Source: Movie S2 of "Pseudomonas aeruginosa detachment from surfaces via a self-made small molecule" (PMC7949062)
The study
The authors study how single cells of the bacterium Pseudomonas aeruginosa (strain PA14) associate with surfaces, and test how small molecules, including the alkyl quinolone 2-methyl-4-hydroxyquinoline (MHQ), act on them.

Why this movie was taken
It is the treated half of a pair; the other movie shows cells given PBS as control. A cysteine point mutation in the pilin subunit PilA (pilA-T51C) lets a maleimide dye (AF488) label type IV pili, thin extracellular polymers that cells can extend and retract. Mid-log cells were labelled first, then given 2 mM MHQ for 5 min on a coverslip and imaged under a 1% agarose PBS pad also containing 2 mM MHQ. Single panel, one fluorescence channel in greyscale, 100X oil objective. Each frame was rescaled to saturate 0.3% of pixels to account for photobleaching, so absolute brightness should not be compared between frames. The printed clock runs from 0 to 55 sec; the frame interval is not stated. Scale bar 5 µm.

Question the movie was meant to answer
What, if anything, do the labelled pili do over time in cells treated with MHQ?

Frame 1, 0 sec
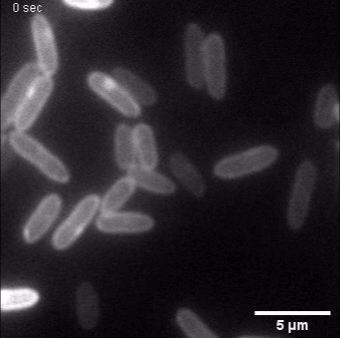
Type IV pili in *P. aeruginosa* are polymers of PilA, normally built at the cell poles. In other work, the ATPase PilB drives subunits out of an inner-membrane pool into the growing fibre, and PilT and PilU drive depolymerization, returning subunits to that pool. A pilus that attaches and then retracts pulls the cell along or toward a surface. Here the dye labels the engineered cysteine in PilA mainly where it is exposed on extended pili; retraction then carries labelled pilin back into the envelope, where it can be reused for new, visible fibres. The experiment asks whether that cycle runs in cells exposed to MHQ.

At the start, I can resolve no filament projecting from any cell into the clear background. Many cells instead glow along their outlines, which fits labelled pilin held in the envelope and suggests that these cells made pili around the time of labelling and retracted them before imaging, either before MHQ or during the five minutes of exposure. A few carry brighter patches near a pole or along the flank, perhaps local pilin accumulations or fibres lying against the cell. Labelling varies widely: dim cells may have had few pili, although labelling efficiency also varies for unknown reasons in other work (PMC12533971), while the two intensely bright cells may be damaged cells whose internal thiols took up dye. One frame cannot separate halted extension from a pause between extensions.

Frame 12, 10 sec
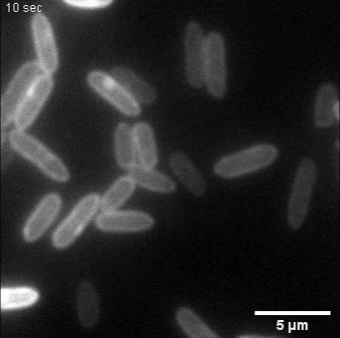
The cells show no visible pilus activity in these 10 seconds: no labelled fibre emerges from a pole, and no cell shifts relative to its neighbours as a retracting, anchored pilus might make it do. In other work with labelled *P. aeruginosa*, pili extend at about 0.25 µm per second and retract at about 0.18 (PMC11868832), so a micrometre-long pilus needs roughly 10 seconds to go out and back. The image changes only every 5 seconds, so a cycle of half a micrometre could fall between two images. Absence from every cell in three images makes a shared chance pause only somewhat less likely.

Pilin stays in the envelope, with outlines still labelled and the mid-flank patches holding their positions. That persistence argues against fibres actively growing or shortening along the cell, and fits static pilin accumulations or stalled fibres. One polar spot weakens slightly, but no fibre appears there, and focus could explain it. In the paired PBS movie, several cells show short projections of about half a micrometre, mostly at their poles, which change from one 5-second image to the next. The quiet here therefore looks unusual, and MHQ may be blocking extension.

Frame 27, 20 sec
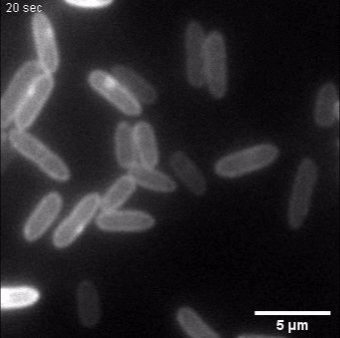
Pilus cycling still looks quiet: no labelled fibre projects from any pole, and the cells keep their spacing and contacts, so nothing suggests that a retracting pilus is pulling on a cell or a neighbour. Twenty seconds without a resolved extension, at the sampled times, makes a shared pause less likely, though not excluded.

The pilin is not entirely static, however. On the upper member of the touching chain, a flank patch that was faint at the start and dimmest at 10 sec becomes more distinct at 15 and 20 sec, while the older flank patches in other cells stay in place. This could be labelled pilin clustering in the envelope, a short fibre lying against the cell, or a small focus change; without a protruding filament, I would not call it extension. The remaining outlines show that labelled pilin is still present, so bulk loss of labelled subunits is a poor explanation. Assembly might be blocked at the motor or its energy supply, but this movie cannot distinguish those.

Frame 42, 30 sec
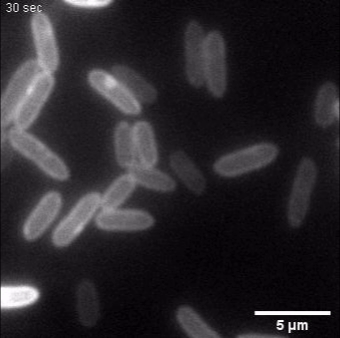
The cells still show no pilus cycling after 30 seconds. No labelled fibre projects into the open space around any pole, and neighbours keep the same contacts and spacing, so there is no sign of an anchored pilus retracting under load. At the rates known from other work, this is enough time for several short extension-retraction cycles, so a shared pause is becoming a poorer explanation than a block or strong reduction in extension.

The patch on the upper chain cell falls back to about the level of the surrounding envelope by 25 to 30 sec, without a fibre appearing beside it. A brief pilin clustering remains possible, but a small focus change is as likely. The older flank patches remain in place, and only the one on the long cell of the lower cluster is a little weaker than at 20 sec. Their fixed positions still fit pilin held in the envelope or inactive fibres lying against the cells.

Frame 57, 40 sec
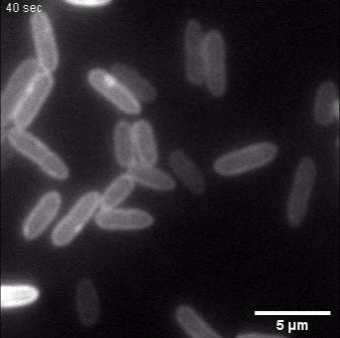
The cells still show no pilus cycling: no labelled fibre leaves a pole, and neighbours keep their contacts and spacing. The whole field has shifted together by about 0.2 µm since the start, which is stage drift and not twitching, since pilus retraction would pull individual cells in different directions.

This quiet also says something about which step may be affected. In other work, cells lacking the retraction motor PilT show no retraction and carry more and longer pili, up to about 10 µm (PMC11868832). If MHQ blocked only retraction while extension continued, labelled fibres should be building up around these cells, and none are visible. The cells therefore more probably fail to start or sustain extension, although fibres lost during handling or too faint to resolve remain possible.

The pilin-rich flank patches hold their places. Those on the long cell and in the left-hand chain have weakened slightly against their own envelopes, while the one on the overlapping pair has not. Uniform bleaching should dim patch and envelope alike, so a small focus change or a little redistribution of pilin fits better. Pilin still marks the envelope, so labelled subunits are present but are not visibly entering new fibres.

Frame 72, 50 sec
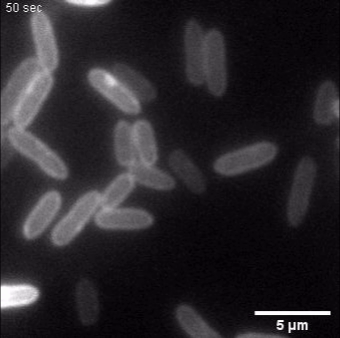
The cells still show no pilus cycling after 50 seconds. No labelled fibre extends into the open space around any pole, and no cell moves independently of its neighbours as a pulling pilus might make it do. This adds duration to the case for blocked or strongly reduced extension, but says nothing new about mechanism.

The pilin patches now behave differently from one another. The patch on the flank of the long cell in the lower cluster continues a gradual fade, and by 50 sec it is no brighter than the rest of that cell's envelope. The one in the left-hand chain weakens slightly more, while the brightest, on the upper cell of an overlapping pair, becomes a little stronger relative to its cell. Bleaching alone would not send them in opposite directions. Pilin may be dispersing slowly in the envelope, or a short fibre lying on the cell may be leaving the focal plane; patches sitting at different depths could also respond differently to one small focus change. Envelope labelling persists, so labelled pilin remains in the cells, though this cannot show whether it is competent for assembly.

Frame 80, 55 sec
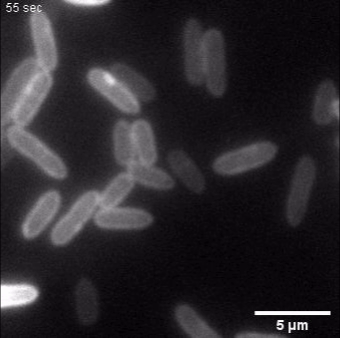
The cells end the recording as they began, with no visible pilus cycling: no labelled fibre projects from a pole, and neighbours keep their contacts while the field drifts slightly as one. The pilin-rich patch on the upper cell of the overlapping pair is as strong as at any time, and a weaker one in the left-hand chain persists, so these look like stable accumulations or inactive fibres lying on the cell.

Fibres labelled beforehand could have been pulled in during the five minutes of MHQ exposure before imaging. If so, cells could still retract while failing to extend again, leaving labelled pilin in the envelope. That would probably point to impaired initiation or PilB-driven assembly, directly or through lost energy or viability at 2 mM. The movie separates none of these. The PBS movie, with its short projections that change between images, supports an effect of MHQ, but it is one other field of cells followed for only 35 seconds.

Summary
*P. aeruginosa* builds type IV pili from PilA held in its inner membrane; in other work, PilB drives extension, and PilT and PilU retract the fibre and return subunits for reuse. Here the dye marks PilA-T51C, so a working cycle should send labelled fibres out and back within seconds.

From 0 to 55 sec, in twelve images 5 seconds apart, no cell shows a resolvable fibre projecting into the clear background, and neighbours keep their spacing and contacts apart from a shared drift of about a quarter of a micrometre. Labelled pilin stays in the envelope throughout, probably returned by retraction before imaging. The only changes are in local patches. A faint one on the upper chain cell brightens at 15 to 20 sec and sinks back by 30 sec; one on the long cell of the lower cluster fades gradually from about 25 sec and is level with the envelope by 50 sec; one in the left-hand chain weakens but lasts; and one on the overlapping pair strengthens slightly near the end. Focus could explain these, but uniform bleaching alone could not, since patches change relative to their own cells and in different directions. The system probably sits in a retracted state with extension blocked or strongly reduced.

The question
In these MHQ-treated cells, the labelled pili do nothing that I can resolve: no fibre extends or retracts, and pilin signal stays in the cell outlines with a few patches, in every image. In the PBS movie, several cells carry short projections of about half a micrometre, mostly at poles, which come, go or change between 5-second images. Added test projections of that length were recovered at least as well in the MHQ images as in the PBS ones, so poorer visibility is an unlikely reason for the difference. The descriptive question is therefore answered fairly clearly, and an effect of MHQ is supported. The limits are one field of cells per treatment, a 35-second control, and filming that begins after treatment, so neither the onset of quiet nor any last retraction is seen. At published speeds of about 0.2 µm per second (PMC11868832), a half-micrometre cycle takes about 5 seconds, so single brief pili could fall between images, and faint or unlabelled ones could be missed. The agarose pad could hold cells still in both movies, so lack of movement says little. The mechanism remains open.

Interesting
First, the two patches that last to 55 sec lie on cell flanks, away from the poles where pili are normally built, and next to a touching or overlapping neighbour. They could be fibres trapped between cells, or pilin clusters in the envelope. With two cases, my confidence is low. Imaging in three dimensions, or shearing cells before mounting, would separate these.

Second, envelope labelling varies widely between neighbours. This may reflect different pilus activity during labelling, though focus and dye access also matter, and other work reports uneven labelling for unknown reasons (PMC12533971); the variation is clear, its cause is not. Filming untreated cells, then measuring each cell's label, would test it.

Third, two cells are intensely bright. Damaged envelopes may have let dye reach internal thiols; this is a guess. A viability stain, plus labelling of a strain without the PilA cysteine, would test it, and washing MHQ out would show whether the other cells can resume cycling.

